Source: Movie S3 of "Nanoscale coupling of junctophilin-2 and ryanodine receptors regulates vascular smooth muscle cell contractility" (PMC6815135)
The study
The authors use antisense oligonucleotides (morpholinos) to lower junctophilin-2, a protein that can tether the sarcoplasmic reticulum to the plasma membrane, in arteries taken from adult mice. They then test calcium signals, potassium currents and contraction in the arterial smooth muscle.

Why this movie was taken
It is the control of a pair; the partner movie shows an artery treated with the Jph2-targeting morpholino. This isolated, intact cerebral artery was cultured for 48 h with a non-silencing control morpholino, loaded with the calcium dye Fluo-4-AM (greyscale, brighter when calcium rises), mounted on glass pipettes, pressurized to 60 mmHg and kept at 37 °C. No drug to stimulate calcium release is mentioned for these recordings. Single panel, spinning-disk confocal, 60x water-immersion objective. Images were acquired at about 53 per second; the file has 130 frames and the printed clock runs from 0 to 10 s. Scale bar 10 µm.

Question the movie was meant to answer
What calcium activity, if any, occurs in the wall of a control artery under pressure, and where and when?

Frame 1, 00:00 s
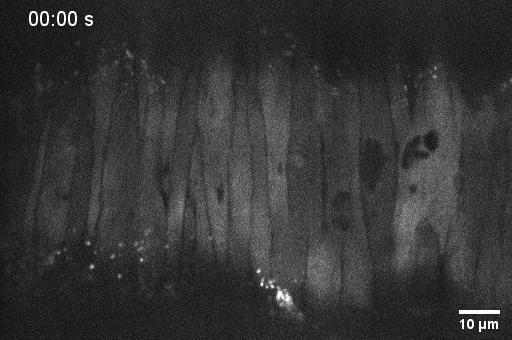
The wall of this pressurized cerebral artery is built from spindle-shaped smooth muscle cells wrapped around the vessel, seen here as parallel bands a few micrometres wide, lying across the artery's long axis with dark borders between them. In such arteries, pressure is known to depolarize the muscle, opening voltage-gated calcium channels and driving contraction. A brake opposes this: where the sarcoplasmic reticulum lies within nanometres of the plasma membrane, clusters of ryanodine receptors release brief calcium sparks, which open nearby BK potassium channels, hyperpolarize the cell and limit constriction. Junctophilin-2 may hold those two membranes together; this control artery should retain it, so its activity is the baseline for the knockdown.

At clock zero the cells show diffuse cytosolic Fluo-4 signal, with no clear spark or wave front inside a cell. They look quiet at this instant, though a single frame cannot establish that. Neighbouring cells differ in brightness, which could reflect resting calcium but equally dye loading or focal depth. Dark ovals inside some cells are probably nuclei or vacuoles that hold less dye. The intense puncta along the edges of the wall are probably trapped dye or debris; a true spark should appear and fade within a fraction of a second.

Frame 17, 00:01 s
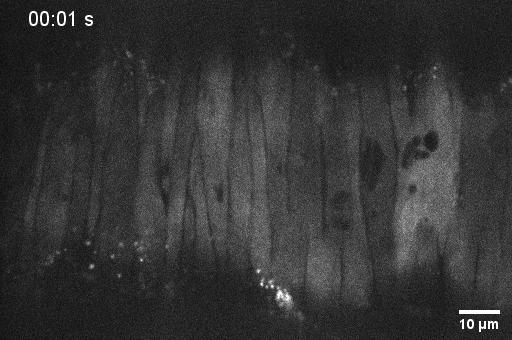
Individual muscle cells are changing their cytosolic calcium independently, so the "quiet" reading at clock zero does not hold. The central cell between the broad cell and its narrow neighbour brightens mid-length in the first third of a second; the bright zone extends along it and lasts about a second before beginning to fade. The slender part of a wedge-shaped cell dims, while the narrow cell touching it brightens. Adjacent cells moving in opposite directions argue against an illumination shift or dye loss.

At about 0.7 s brief local releases appear. A pale cell at the end of the wall away from the large dark oval shows a spot about 3 by 4 µm that rises by half and falls by about half in the next image: a good calcium spark candidate, from a cluster of ryanodine receptors. The broad central cell flares at one edge of its upper part, which then stays brighter, so focal release there may have seeded a slower rise. A thin cell beside its taper also flashes.

The longer signals resemble the calcium waves described in pressurized arteries, where IP3 receptors release reticular calcium asynchronously [PMC10663617]; the receptor cannot be told here. Cell borders hold still, so the wall shows no contraction.

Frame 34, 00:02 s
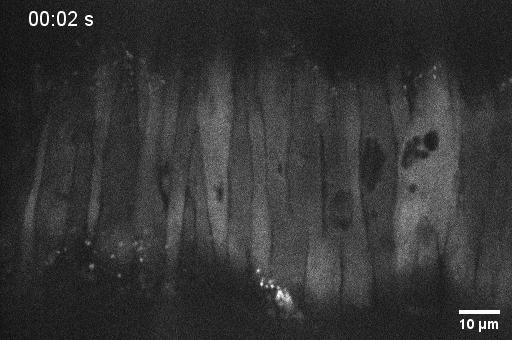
Two kinds of calcium signal run side by side in the wall: brief local release and slower rises through whole cells. About 0.4 s into the interval the broad central cell flares along one edge of its upper part for a single image. In the next, the narrow cell touching the wedge shows two bright zones at separate points, and the cell between it and the broad cell lights up at its lower tip. The lower zone and the tip spot are 2 to 4 µm across and largely gone within about 0.15 s, as calcium sparks would be; the upper zone is longer and lasts about 0.4 s. The tip spot, up by roughly 45%, is the strongest, and it fires again 0.8 s later, so a fixed cluster of ryanodine receptors probably sits there. If it faces BK channels, as junctophilin-2 tethering would favour, it would act on membrane potential more than on bulk calcium; this movie cannot show that.

The broad cell then brightens along its whole length. Its taper starts slightly before its middle, so two release sites meeting is as likely as one wave. The cell with the firing tip loses most of its earlier calcium, while slender cells toward the other end of the wall load, so cells remain unsynchronized. Borders hold position, so no contraction is evident.

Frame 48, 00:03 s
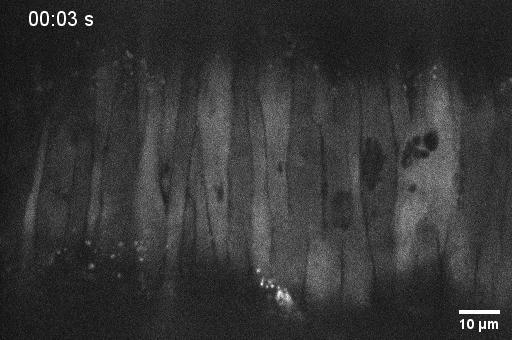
Calcium release is passing through different muscle cells as propagating waves while sparks continue between them. The strongest rise fills a spindle-shaped cell on the side of the broad cell away from the wedge: its front moves down from the upper end, covering about 15 µm in 0.6 s, roughly 25 µm/s. The wedge-shaped cell fires too, in the opposite direction, its slender lower part rising first and its wide upper part about half a second later. Speeds like these fit calcium-induced release relayed along the reticulum. The broad central cell dims over most of the interval, probably as SERCA pumps refill the reticulum and the plasma membrane extrudes calcium.

At about 0.3 s the pale cell near the slender end cells sparks where it did in the first second, rising by about half and falling sharply by the next image, and it sparks again at the end. The firing tip beside the broad cell's taper and the lower site in the narrow cell both repeat near 0.85 s. Such fixed sites suggest receptor clusters held in place.

The rises stop at cell borders, favouring release organized within each cell over a shared depolarization, though calcium-channel entry could contribute. Cell outlines hold position, so these signals produce no visible contraction.

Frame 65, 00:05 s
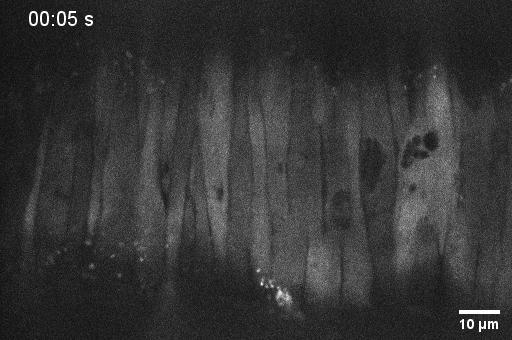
Calcium release continues cell by cell, and separate parts of one cell can take turns. The wedge-shaped cell that had just loaded dims through its wide part, consistent with clearance. Beside it, the narrow muscle cell starts brightest in its lower half; from about 0.6 s in, a segment near its other end brightens and stays raised to the end. No continuous front links the two, so this may be a second release site in the same cell. The pale cell between the spindle-shaped cell and the slender end cells also fills, while the spindle cell passes its peak and begins to decline.

The broad central cell regains calcium in the taper it had been clearing, suggesting its stores are ready to release again.

About 0.45 s in, the firing tip next to that taper sparks for the fourth time in under three seconds, up by about a third and largely gone within 0.15 s. Another spot of similar brightness appears near 0.85 s in the cell holding a round dark body. A site that refires at intervals of 0.7 to 0.9 s must recover within that time. Cell borders hold still, so none of this activity yields visible shortening.

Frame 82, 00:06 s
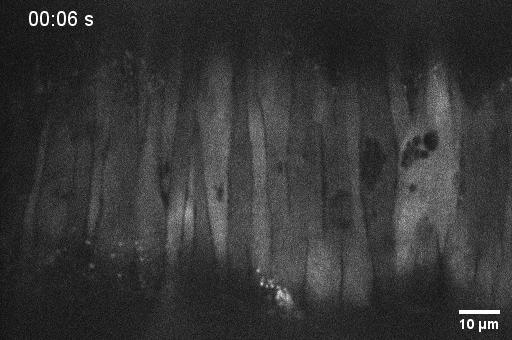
A thin muscle cell wedged beside the taper of the broad central cell starts a strong, sustained calcium release, the clearest of the movie so far. Its fine upper process brightens first, about 0.25 s in, and the rise then passes down the cell, covering roughly 10 µm in 0.6 s. So the event begins as a wave. A zone several micrometres long where the process widens becomes the brightest and, unlike a passing wave, stays high to the end, about a second after onset. Release there is probably renewed faster than SERCA and extrusion clear it.

The narrow cell next to it brightens more slowly in its lower half. Calcium or IP3 passing through gap junctions could link the two, but coincidence is equally possible. The broad cell's taper climbs and stays raised while its upper part dims slightly. The slender cell at the end of the wall and the spindle-shaped cell, both loaded earlier, are clearing.

Sparks continue alongside: the firing tip beside the broad cell's taper repeats at about 0.5 s, more weakly than before, and a brief spot appears near the end in the cell holding the round dark body. Cell borders hold position, so there is still no visible contraction.

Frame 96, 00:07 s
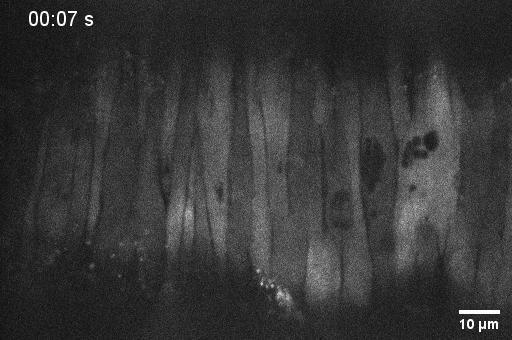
Calcium release keeps rotating through the muscle cells, and the wedge-shaped cell that loaded near 3.5 s and then cleared is loading again. Its wide upper part climbs slowly through the interval and fastest at the end. That repeat suggests its reticulum refilled enough to release again, though one recurrence cannot establish a rhythm. The narrow cell touching it runs out of step: its upper segment peaks around mid-interval and is fading as the wedge brightens. A blunt cell end nearer the wall's edge brightens over the second half. The spindle-shaped cell on the far side of the broad cell continues to clear, losing most of its earlier wave.

The thin cell's hot zone beside the broad cell's taper remains high, now about two seconds after onset, strengthening the case for renewed release rather than one spark. The taper itself dims slightly.

Local release is weaker here. The firing tip beside the taper gives only a faint flash. In the cell holding the large dark oval, a spot beside the oval appears at about 0.6 s, and the cytosol around it is brighter afterward, so a focal release may have triggered that slower rise. Steady cell borders again show no visible contraction.

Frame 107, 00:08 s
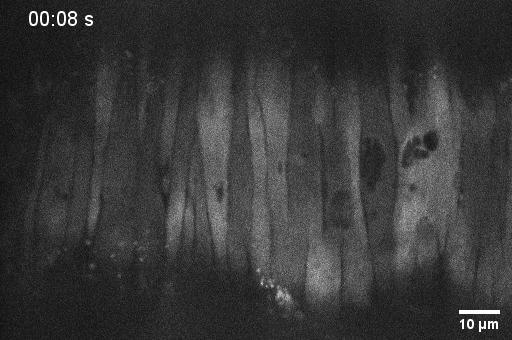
The thin muscle cell's sustained calcium release is running down. Its hot zone beside the broad central cell's taper is still strong early on, then falls to about half its peak rise by the end, nearly three seconds after onset. It dims in place, with no front leaving for the rest of the cell, which favours repeated local release over a travelling wave in this phase. Probably the local store is emptying or its receptors inactivating while SERCA and extrusion catch up.

The broad cell alongside does the reverse, brightening from its upper part toward its middle late in the interval. Farther along, the narrow cell beside the large dark oval starts a rise near mid-length, and the vacuole-bearing cell dims slightly. The wedge-shaped cell stays raised.

A pale cell near the end of the wall away from the oval shows local release that moves: a spot near its lower end at about 0.15 s, then, within 0.4 s, activity some 7 µm farther up. This could be a short wave or two neighbouring sites igniting in turn. The firing tip beside the taper sparks again at about 0.7 s, back in the place it has used since 1.7 s. Steady borders again show no visible contraction.

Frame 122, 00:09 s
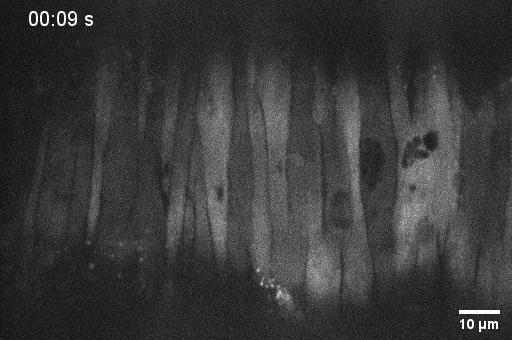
The narrow muscle cell beside the large dark oval now makes the largest calcium rise in the wall. It starts near mid-length, level with the oval, and spreads along the cell; toward its upper end the front covers about 15 µm in roughly half a second, as a calcium wave would. The signal keeps climbing and shows no decay by the end, so release or entry is outrunning clearance.

The thin cell beside the broad central cell's taper completes its release: the hot zone flares modestly once more in the first third of a second, then sinks to near its neighbours' level. A last weak burst from the same stretch fits a local store or receptor cluster running down.

The narrow cell touching the wedge-shaped cell dims along most of its length while the wedge climbs further, so these adjacent cells handle calcium independently. The broad cell's middle and taper peak about half a second in and then ease. Late in the interval the large vacuole-bearing cell regains calcium below its vacuoles.

Local release is sparse: the pale cell near the slender end cells gives one brief spot at about 0.25 s, in its usual place. Cell borders hold, so release continues under steady pressure without visible shortening.

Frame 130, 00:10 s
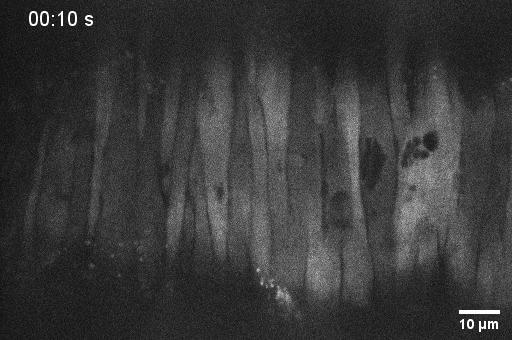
The cell between the broad central cell's taper and the narrow cell touching the wedge, which was bright in the first second and has since sparked repeatedly at its lower tip, begins a larger calcium release just as the recording ends. A faint rise in its lower half over the last few images grows into a patch about 10 µm long, well above the tip spot, and is still brightening at the end. It is larger than the sparks seen here, so it is probably the start of a wave, though its spread and decay are cut off.

The cell holding the large dark oval also brightens through its upper part, and at about 0.3 s a spark-like spot appears in the cell holding the round dark body. Clearance shows elsewhere: the broad cell's upper part dims, and a slender cell at the opposite end of the wall loses signal along its lower taper. The wedge and the narrow cell by the large dark oval stay raised.

Over these ten seconds, the control muscle shows cell-confined calcium rises, some propagating as waves, and repeated spark-like events at fixed sites, with no visible shortening. That fits local reticulum release at steady pressure, but BK activation and junctophilin-2's role need the current recordings and knockdown comparison.

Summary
Smooth muscle cells wrapped around this pressurized artery each manage their own calcium. Pressure is known to depolarize such cells, promoting calcium entry and constriction. Ryanodine-receptor sparks near the plasma membrane can oppose this by opening BK channels, a coupling junctophilin-2 may support. The movie shows only cytosolic calcium.

Two kinds of activity ran throughout. Brief spots a few micrometres across rose by 20 to 50% and largely faded within about 0.2 s, as sparks would; several sites fired repeatedly. Slower rises filled single cells for one to several seconds. A spindle-shaped cell carried a wave from about 2.5 s, moving near 25 µm/s. The wedge-shaped cell fired near 3.5 s, cleared, and climbed again from about 6 s to the end. A thin cell held a hot zone from about 5.3 s, half decayed by 8.2 s and near its neighbours by 9 s. The narrow cell beside the large dark oval rose strongly after 8 s. Cell borders held position, so no shortening was evident. Reticulum release followed by reuptake and extrusion probably explains these signals, but no source was tested.

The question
The movie answers this largely. Control muscle under pressure has spontaneous calcium activity across the wall, as local spark-like events and as slower rises confined to cells or parts of cells. The best spark site, at the lower tip of the cell between the broad central cell and the narrow one, fired seven times between about 1.7 and 8 s. A pale cell near the slender end cells sparked at one place at about 0.7, 2.9, 3.6, 4.3, 7.8 and 8.5 s. The 3 s frame shows the spindle cell's wave, the 6 s frame the thin cell's release, and the 9 and 10 s frames the rise beside the oval.

The cells are mostly out of step, but in the last third several neighbours between the wedge and the dark oval brightened together; shared drive or a small focal shift could contribute. The edge puncta persist and dim gradually, so they are not sparks. The file keeps about one in four acquired images. Sparks in another intact artery half-decay in about 20 ms [PMC3170618], so events are surely missed and true durations cannot be read. Receptor type, BK activation and junctophilin-2's role remain unanswered. The single knockdown movie also shows abundant local events, at least as many as here, which argues against a simple loss of sparks but is not a statistical comparison.

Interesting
Some spark sites kept their place for seconds, the tip site firing roughly every 0.7 to 1.4 s. That could be a receptor cluster anchored at a junction, where junctophilin-2 might hold it against BK channels. I am confident of the repeats, not of the anchoring. In mesenteric muscle cells, lowering junctophilin-2 raised spark frequency, left spark amplitude unchanged and weakened BK currents [PMC6721949]. Simultaneous spark imaging and current recording would test whether coupling, not release, is what junctophilin-2 provides.

The thin cell's release began as a wave and then stayed in one stretch for about three seconds, flaring once before ending. This could be repeatedly firing receptors or persistent local calcium entry. I am sure of the event, unsure of its source; ryanodine, IP3-receptor and calcium-channel blockers, with full-rate imaging, would separate these.

One broad cell with vacuole-like dark bodies stays brighter than most neighbours. It may be stressed by isolation or culture, or simply be better loaded with dye. Confidence is low. A ratiometric dye, a viability stain and uncultured arteries could distinguish these; its calcium should be interpreted cautiously until then.

